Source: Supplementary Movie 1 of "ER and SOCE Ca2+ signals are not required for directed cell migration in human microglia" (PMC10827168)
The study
The authors grow microglia from human induced pluripotent stem cells (iMG), release ADP, a nucleotide that damaged cells give off, from a glass pipette, and film cell movement and intracellular calcium together. They then test the role of calcium and other signals with drugs and gene editing.

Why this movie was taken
It is a feasibility test of imaging both things in the same cells. The iMG express Salsa6f, a calcium reporter joining GCaMP6f (brighter when calcium rises; presumably green) to tdTomato (the reference signal for the ratio; presumably red); overlap looks yellow. Single merged panel, 10x objective, cells on fibronectin-coated glass at 37 °C. In the methods the pipette tip is at the centre of the field and gives 20 ms puffs of 50 µM ADP at 0.5 Hz after a 2 to 5 min baseline; whether the baseline is included here is not stated. Acquired at 0.3 Hz; printed clock 0.00 to 29.90 min. Scale bar 100 µm.

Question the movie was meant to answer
Can calcium and cell position be followed together over a long recording, and what does each do, and where, when ADP is released?

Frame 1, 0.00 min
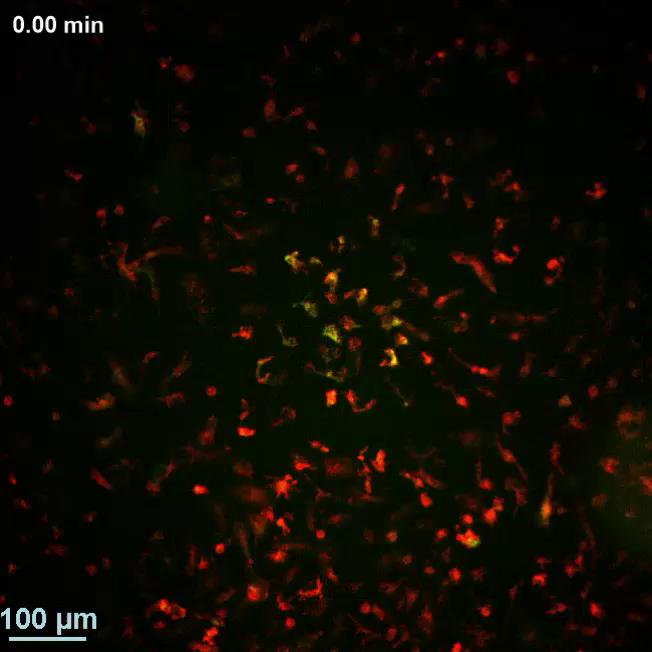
These are human microglia, the brain's resident immune cells, which sense nucleotides spilled by damaged cells and migrate toward the source. In other work, ADP acts mainly on P2Y12 and P2Y13, Gi-coupled receptors. Their signalling activates phospholipase C, IP3 releases calcium from the endoplasmic reticulum, and store-operated entry can prolong the rise. The same receptors also steer the actin cytoskeleton, so a cell in an ADP gradient can both signal and polarise. Salsa6f reports both: GCaMP6f brightens with cytosolic calcium, while tdTomato marks each cell whatever its calcium level. The experiment asks how far these responses extend around a point source and how long they last.

Calcium already appears raised locally. Roughly twenty cells within about 100 µm of the field centre, where the tip should be, show strong GCaMP6f relative to tdTomato, whereas most cells farther out are dominated by tdTomato, as expected at rest. This suggests that puffing has begun or the pipette is leaking, though one frame without a clear baseline cannot prove it. A few distant cells also show GCaMP6f signal, probably from spontaneous activity. The microglia are scattered across the field as rounded, elongated and branched cells, with no obvious crowding at the centre, so any recruitment is at an early stage.

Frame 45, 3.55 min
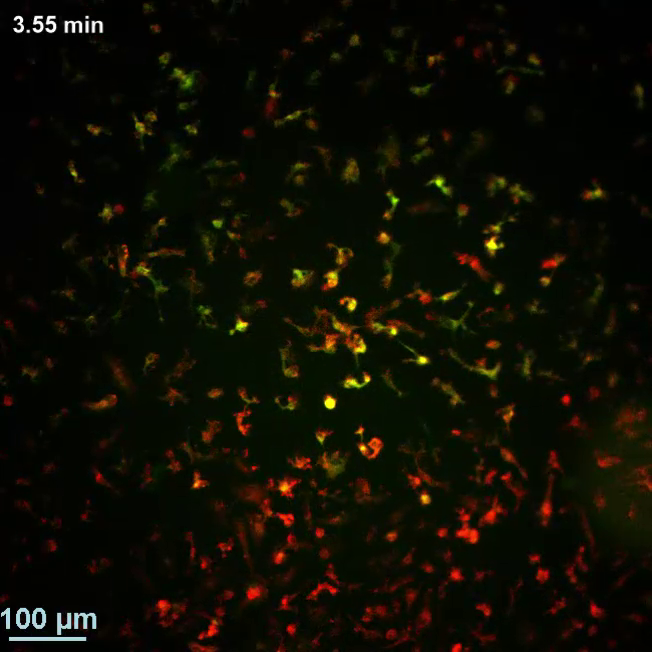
The microglia switch abruptly from local to widespread calcium signalling. In the first minute the central calcium signal mostly subsides. Then at 2.10 min GCaMP6f jumps in cells up to about 150 µm from the centre, within one frame. It reaches about 200 µm by 2.18 min and roughly 400 µm on one side by 2.42 min. This outward front in about 20 seconds suggests that puffing began just before 2.1 min and that the flow of the puff, more than diffusion, carried ADP; the earlier central signal better fits leak or spontaneous activity.

The response is lopsided. On the opposite side many cells within about 230 µm brighten too, most of them more weakly or briefly, while those beyond scarcely respond. A forward-directed puff could explain this, though uneven responsiveness could contribute. Outer responding cells rise a second time near 3.2-3.6 min and stay raised, while several central cells partly dim. In other work on human iPSC-derived microglia, ADP gives a fast peak and then minutes of sustained calcium fed by Orai channels (PMC8906810).

Central cells gather into a loose cluster, one approaching by about 20 µm. Inward drift near the centre preceded the calcium burst, so the burst did not start all movement. A very bright rounded cell nearby barely moves, showing that high calcium alone does not ensure migration.

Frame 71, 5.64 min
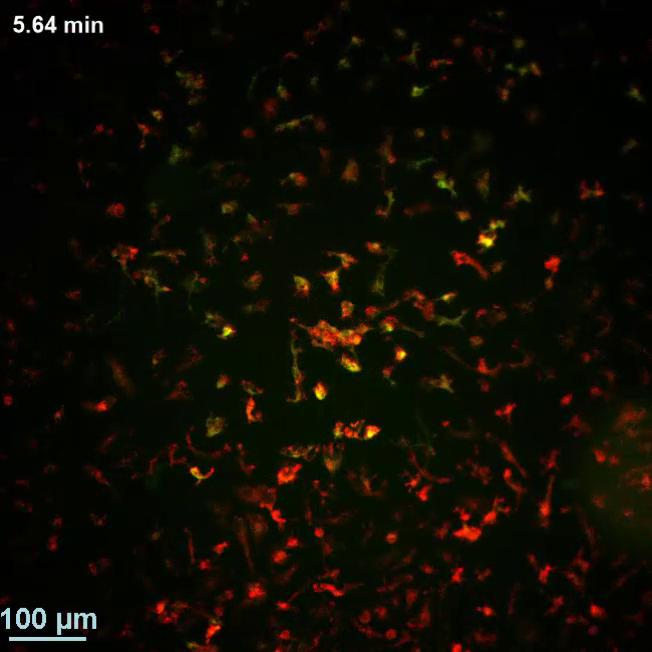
The microglia keep converging while their calcium subsides from its peak to a lower plateau. GCaMP6f dims gradually relative to tdTomato across the responding side and in central cells, yet at 5.64 min more than half of the outer cells on that side remain clearly raised, against about one in twenty before 2.1 min. Calcium pumps, partial store depletion and receptor desensitisation probably bring the peak down, while continued ADP and store-operated entry could hold the plateau. Peak calcium is therefore not needed for continued recruitment, but a sustained moderate rise may still support it.

The loose central group compacts into a dense, mostly tdTomato-dominated cluster. A curved neighbour shortens and moves about 20 µm to its edge, while another cell travels nearly 30 µm inward along its leading process, consistent with actin-driven protrusion and rear retraction. Recruitment now reaches cells 120-230 µm out, which move inward at roughly 2-3 µm/min.

The very bright rounded cell refines the earlier note: it was delayed rather than immobile. It stays in place until about 4.3 min, then elongates and moves roughly 20 µm inward as its calcium signal begins to fall. Perhaps very high calcium favours contraction over polarised migration, but one cell cannot establish this.

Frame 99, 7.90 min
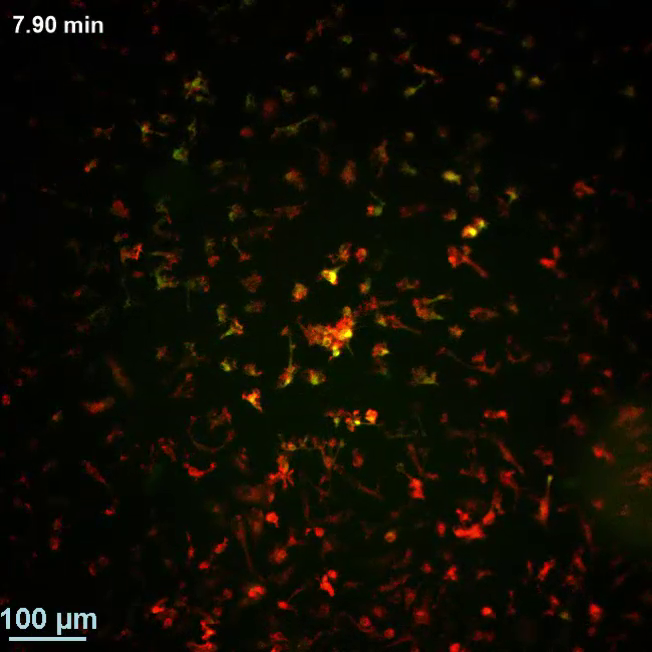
The microglia keep a shared, sustained calcium rise on the responding side while individual cells near the centre brighten on top of it. The outer cells do not return to rest: their GCaMP6f rises slightly again to about 6.7 min, and at 7.90 min roughly six in ten are still well above their level before 2.1 min. Continued ADP with store-operated entry could sustain this. From about 7.2 min GCaMP6f also rises and stays high in a cell just outside the cluster and in another at the cluster's edge. Refilled stores, contact with neighbours or ATP/ADP released by them could contribute. Rounding and overlap brighten both reporters, so the edge cell's rise is less certain.

The cluster shortens and thickens, and a calcium-bright cell beside it moves roughly 25 µm to join by about 7 min. A neighbour on the opposite flank becomes continuous with the cluster while its own body barely shifts, so the cluster probably extends to meet it. The formerly very bright rounded cell spreads and advances about another 20 µm with lower calcium. Recruitment thus includes cells with both high and low calcium, so the momentary level alone does not decide which single cell moves.

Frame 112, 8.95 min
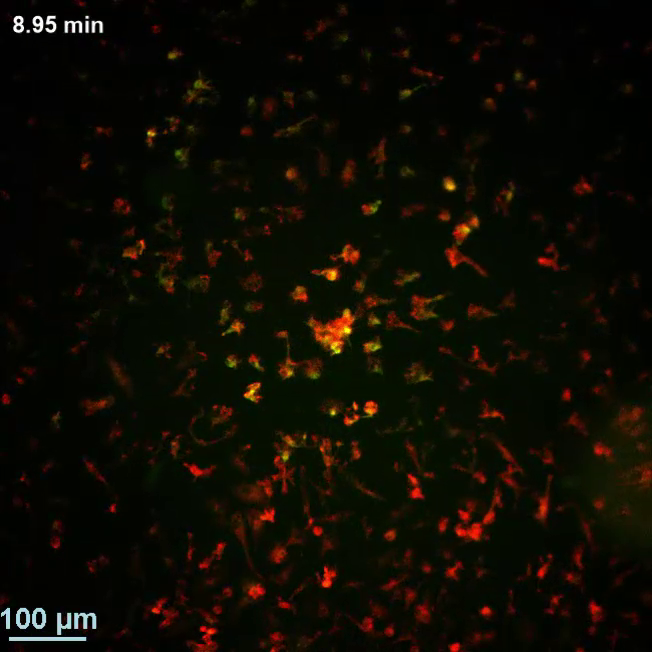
The cluster now mainly consolidates while nearby microglia continue to arrive slowly. Its outstretched flank pulls in by about 10 µm and the mass becomes compact, probably through cell-cell adhesion and actomyosin contraction. Two cells beside it, on the side away from the strongest calcium response, advance by a similar distance. Attraction therefore seems to persist, and from more than one side.

The sustained calcium rise on the responding side weakens further but has not ended, and individual signals stand out on top of it. GCaMP6f stays high at the cluster's edge, but the bright cell just outside it dims from about 8.4 min. As it dims, this cell loses one process and extends another sideways, with little inward movement, so falling calcium does not by itself release a cell to migrate. On the far side, about 190 µm from the cluster's centre, one cell brightens near 8.06 min, dims, then brightens again near 8.38 min. This suggests repeated store release and refilling, perhaps by spontaneous activity or spreading ADP.

A long-process cell near the cluster keeps its thin extension while its body barely follows: protrusion and body movement are separable steps.

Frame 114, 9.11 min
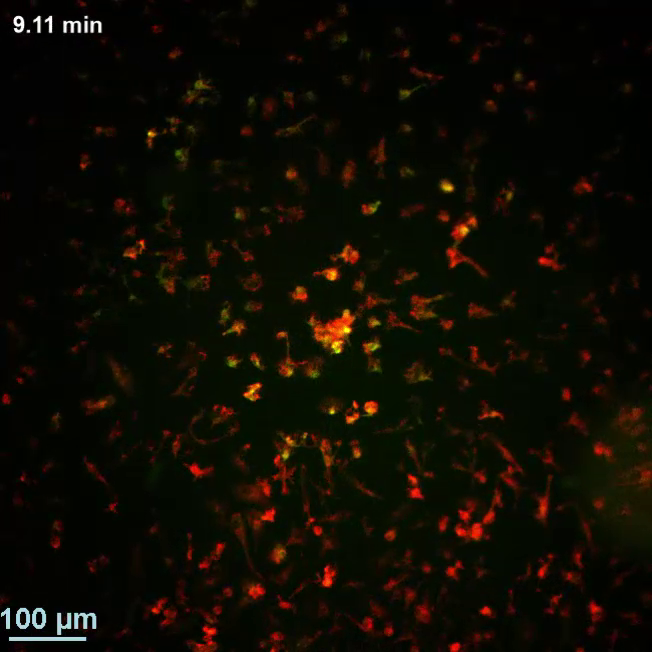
The microglia barely change position over these ten seconds, as expected for cells that migrate only a few micrometres per minute here. The central cluster keeps its outline, its outstretched flank slims only slightly, and the long-process cell still holds its thin extension without its body following. GCaMP6f stays high in the cells at the cluster's edge, so their raised calcium is sustained over this interval.

Calcium can change faster than shape. Roughly 300 µm from the cluster, on the previously quiet side, one rounded cell shifts from tdTomato-dominated to visibly GCaMP6f-positive by 9.11 min, while its neighbours stay low and it does not obviously move. Store release in that single cell is the likely cause, whether spontaneous or triggered by a little ADP reaching it. An isolated responder does not show that the ADP signal has spread across this side, and a rise caught only at the end of the interval needs later frames to confirm it.

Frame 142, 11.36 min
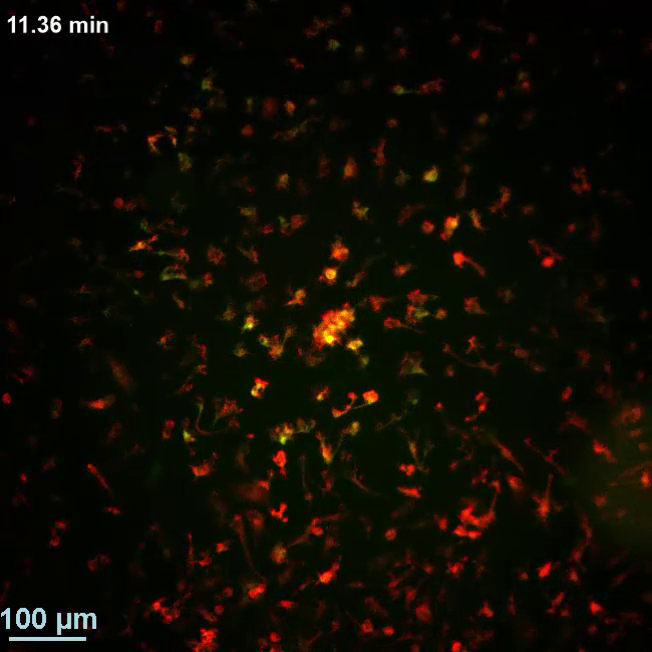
The microglia pack the central cluster tighter, and calcium within it rises modestly before easing. The ragged mass rounds into a compact oval by about 10.6 min, while GCaMP6f relative to tdTomato increases across it by about a sixth, then partly falls back by 11.36 min. Dense exposure to ADP, contact, or nucleotides released by neighbours could raise this signal, though stacked bright cells and saturated tdTomato may exaggerate its patches.

Recruitment remains uneven. A calcium-bright cell beside the cluster advances about 20 µm, nearly reaching it, whereas two cells on another flank draw in processes with little inward progress.

The long-process cell refines the earlier note: its body was delayed, not left behind. The swollen tip holds its place while the body closes about 20 µm, as if the tip anchored and actomyosin pulled the rear forward.

Roughly 350 µm away, one elongated cell flashes GCaMP6f near 10.64 min and is back to tdTomato-dominated by 10.96 min without moving, probably a brief store release.

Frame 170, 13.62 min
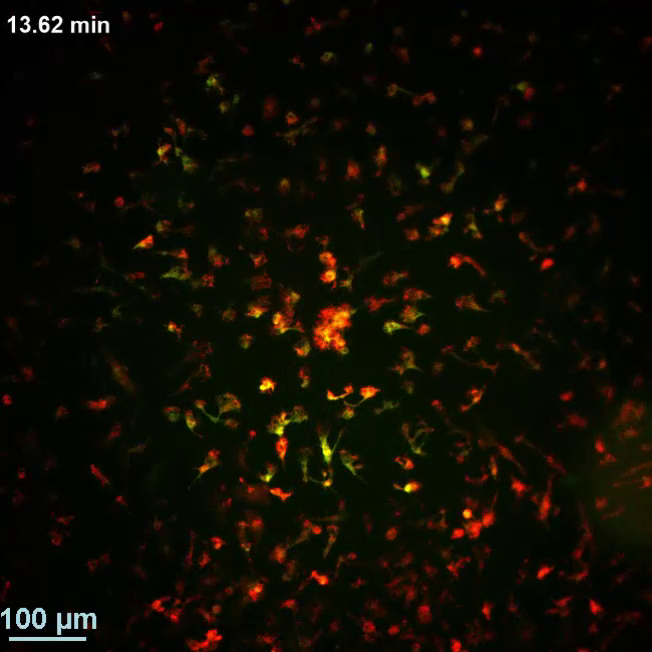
The microglia on the side that had responded only briefly now mount a sustained calcium response as a group, while recruitment continues. From about 11.5 min GCaMP6f climbs in cells roughly 120-230 µm from the cluster, peaking near 13.6 min; cells on one neighbouring flank rise too, and those farther out on this side mostly remain tdTomato-dominated. Many of these nearer cells had already brightened briefly just after 2.1 min, so this is a second response and not their first. ADP has probably built up here, though nucleotides from neighbours could contribute. Meanwhile the side that responded first still holds its raised plateau.

The brightest, an elongated cell, brightens over about a minute without its body moving, so calcium does not by itself drive displacement. Another just beyond flashes near 12.9 min, then fades, so responses still differ between cells. As a group, however, cells 120-230 µm out are moving inward at about 2.5-3 µm/min.

The calcium-bright cell beside the cluster covers its last 20 µm and merges by about 12.5 min, with a dimmer cell following it to the edge. Meanwhile the cluster's brightest patch dims, so its earlier rise was not sustained. Two cells on another flank come into contact short of the mass, one moving and one nearly still, perhaps a small secondary cluster held by adhesion.

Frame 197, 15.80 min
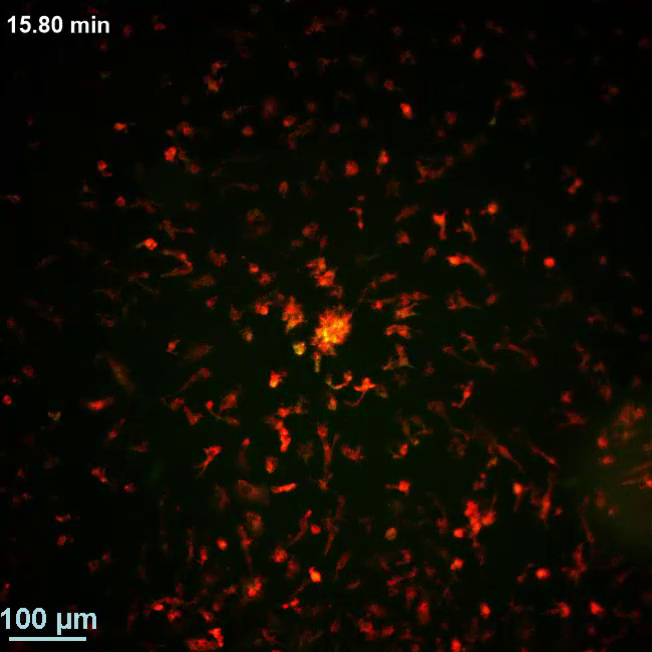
The microglia lose their shared calcium response within about half a minute, and long-range recruitment stops with it. GCaMP6f starts to fall around the cluster at 14.91 min; cells on the first-responding side 300 µm or more out follow about 15 seconds later, and by 15.4 min most cells are tdTomato-dominated. Both sides fall together. On the first-responding side this ends a plateau of nearly 13 minutes, and on the other a rise of about three minutes that had already begun to ebb. The near-synchrony and the inside-out order suggest that ADP delivery at the tip stopped or dropped sharply, with dilution and breakdown clearing the rest (microglia carry the ectonucleotidase CD39; PMC9868579), better than independent desensitisation. The cluster dips by about a third and recovers by 15.4 min, and a rounded cell beside it brightens by 15.80, arguing against a detection fault. Residual ADP at the tip or nucleotides released by packed cells could sustain them.

Cells 120-230 µm out, moving inward at nearly 3 µm/min until the drop, show no net approach from 15.07 min on. Nearer the centre, recruitment continues: one small cell moves nearly 30 µm to the cluster's edge, trailing a process, while the mass rounds up. An elongated cell about 200 µm out flashes alone near 15.07 min without moving.

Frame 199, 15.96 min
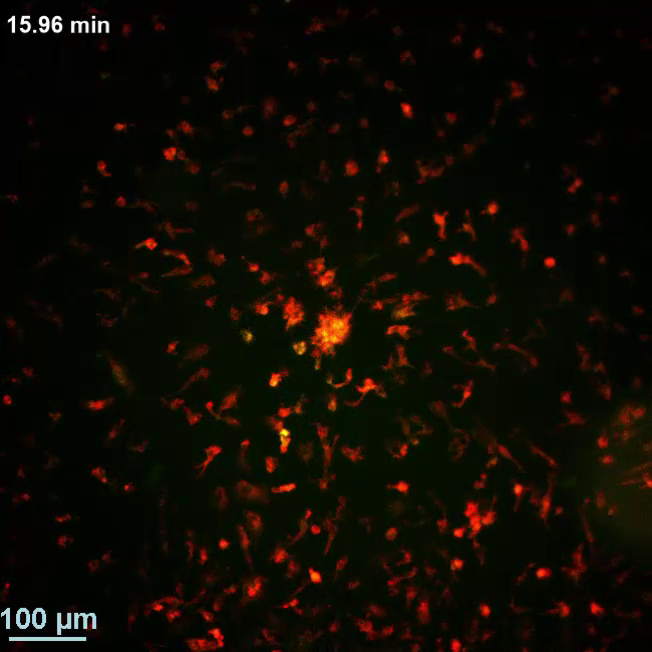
After the shared drop, the microglia go back to signalling one by one, and over these ten seconds calcium changes far more than position. About 150 µm from the cluster, one elongated cell stays tdTomato-dominated through 15.88 min, then turns strongly GCaMP6f-positive by 15.96, mainly at the end nearer the cluster. Store release probably starts or is strongest there, although two touching cells could look the same. A rounded cell about 110 µm away on another flank brightens more gradually, already rising at 15.88 min. Their separate timing argues against a new field-wide ADP wave; residual ADP or spontaneous release could trigger each.

Other calcium signals recede: GCaMP6f eases in the cluster's brightest patch and the rounded cell beside it, and fades at the edge of a neighbouring small group. The rebound seen at 15.80 min was therefore partly short-lived, though the cluster remains raised. The small trailing cell shifts only a few micrometres, so the new calcium rises bring no immediate movement.

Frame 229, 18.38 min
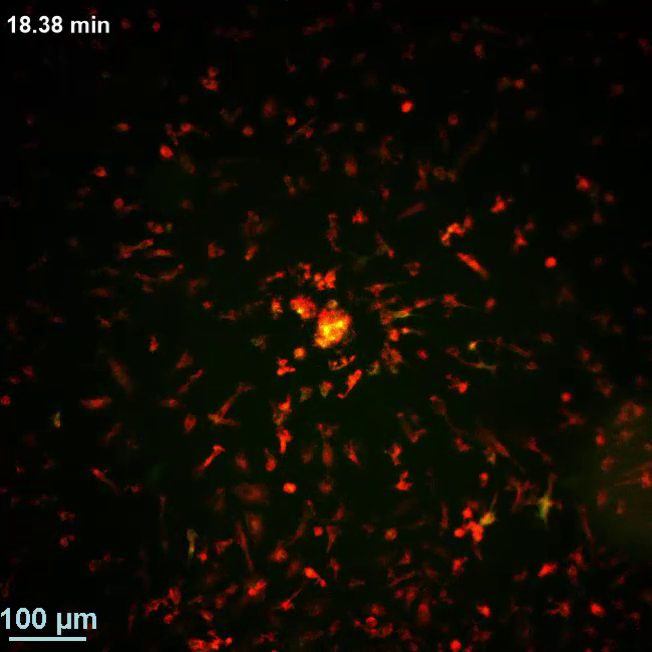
The microglia now signal one by one, and recruitment has shrunk to the neighbourhood of the cluster. Cells beyond about 120 µm make no net progress inward, whereas close neighbours still approach. In the cluster, GCaMP6f climbs by 17.17 min and stays raised in several patches to 18.38 min. ADP remaining or leaking at the tip, or nucleotides from packed neighbours, could sustain it, though stacked cells exaggerate brightness. The mass also takes up its trailing processes and smooths into a compact oval.

Some cells fire repeatedly. The elongated cell about 150 µm away spikes near 16.4-16.5, 17.17 and 17.57 min, with its touching neighbours partly brightening too. Another about 200 µm out spikes roughly every half minute, each time for about one frame, while its body stays in place. This fits an internal cycle of store release, pumping and refilling better than fresh ADP pulses, since the two keep separate timing. Two more brighten by 18.38 min beyond 300 µm.

The small neighbouring group rounds up and shifts about 10 µm, nearly touching the cluster, so microglia may approach as adherent groups. A tdTomato-dominated cell advances about 15 µm, trailing a thin tail, whereas the formerly calcium-bright round cell dims almost in place: again, calcium level and movement do not match.

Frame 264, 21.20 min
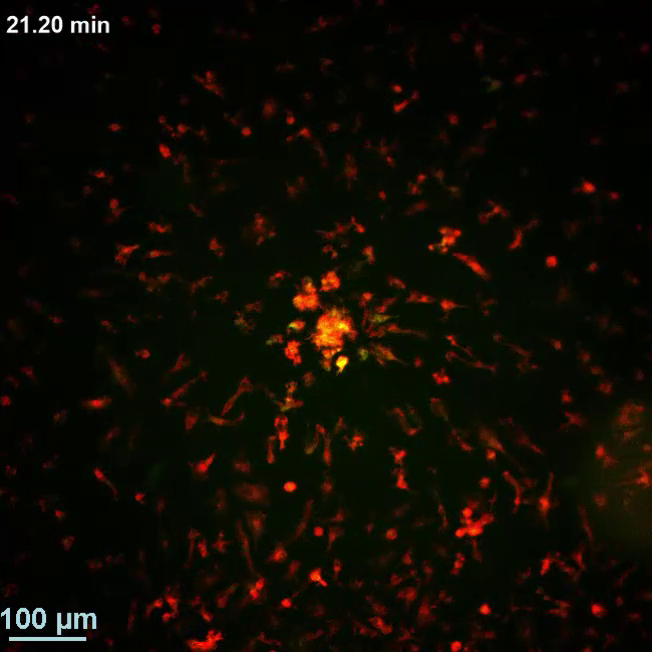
The microglia now collect around the main cluster as adherent satellite groups as well as joining it. The rounded cell that had dimmed meets a small group beside it by about 19.8 min, and the combined group then compacts near the cluster. The other neighbouring group does not fuse: it gathers cells from its far side and a small gap opens, so its earlier approach was not a committed merger. Cell-cell adhesion may compete with the central cue.

Calcium comes and goes while a cell migrates. The thin-tailed cell travels nearly 30 µm inward and shortens its tail, and on the way it fires at least three times: briefly at 18.78 min, for about half a minute from 19.6 min, and again from 21.03 min, close to the cluster. Between these signals it keeps moving, so migration needs no continuous strong rise, yet each spike could still help contract its rear. Higher ADP near the tip or contact could trigger them. Another cell covers a similar distance with calcium raised. Beyond about 120 µm there is still little net approach.

The cluster's brightest patches dim, though calcium stays raised, and its smooth outline becomes ragged with fine processes. Its outer cells are probably protruding or rearranging, so compaction is reversible.

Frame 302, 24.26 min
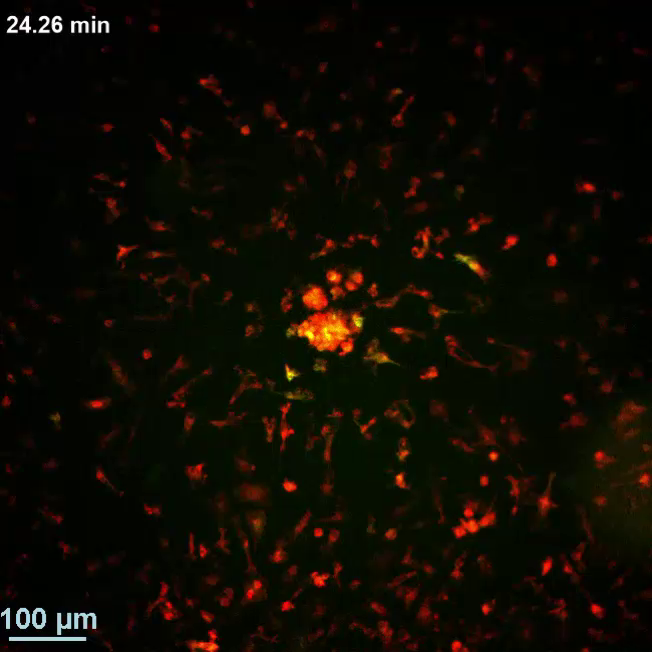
The microglia now feed the main cluster with whole satellite groups, not just single cells. The group joined earlier by the rounded cell, with a calcium-bright cell on the same flank, travels roughly 20 µm inward and becomes continuous with the mass by about 22.7 min, widening it. The other neighbouring group instead rounds up and draws closer without fusing, while a cell moves about 30 µm inward to join a third, looser satellite. Adhesion and cortical actomyosin tension probably keep each group cohesive, so merging depends on more than a shared chemotactic cue.

Calcium rises remain individual. The thin-tailed cell's rise fluctuates as it nears the cluster's edge and fades only by about 22.6 min, whereas another cell approaches by about 20 µm on the opposite flank with GCaMP6f raised. About 200 µm out, the elongated cell that fired earlier keeps spiking almost in place, near 22.73, 23.21, 23.69 and 24.26 min, each time for a single frame. Such regular firing after the shared response has ended fits an internal cycle of store release and refilling better than incoming ADP. Bright patches persist inside the cluster, perhaps from residual ADP or nucleotides released by neighbours.

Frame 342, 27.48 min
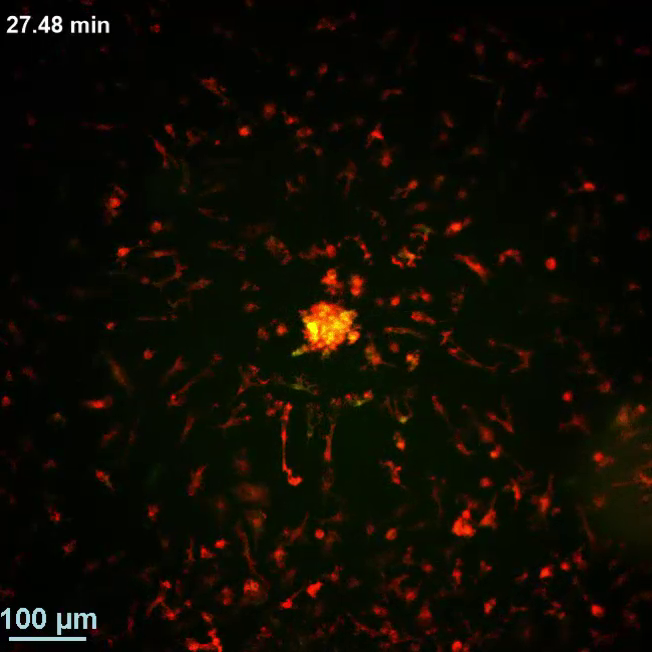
The microglia complete the merger that had stalled: the rounded satellite beside the main cluster touches it by 24.82 min and is absorbed by 25.87, and the mass rounds up. It was therefore delayed, not excluded. Adhesion followed by actomyosin tension could explain why slow approach gave way to rapid rounding. The looser satellite barely moves, so the cue alone still does not decide fusion.

A calcium-bright cell nearby dims while covering about 25 µm to the cluster's edge, where it remains as a stretched projection. The elongated cell about 200 µm out keeps firing single-frame spikes near 24.9, 25.3, 25.95, 26.5 and 27.1 min, about every 35 seconds and still in place, so its store cycling continues. GCaMP6f rises broadly in the cluster, with one very bright patch by 27.48 min, though stacking may exaggerate it.

On that calcium-bright cell's flank but farther out, an elongated cell and a rounded one join into a thin strand nearly 100 µm long by 26.92 min. Several fronts nearby lie in a loose row short of the cluster. The strand's own front stays put, but others in the row advance by about 20 µm, so their alignment does not mark a common stopping line.

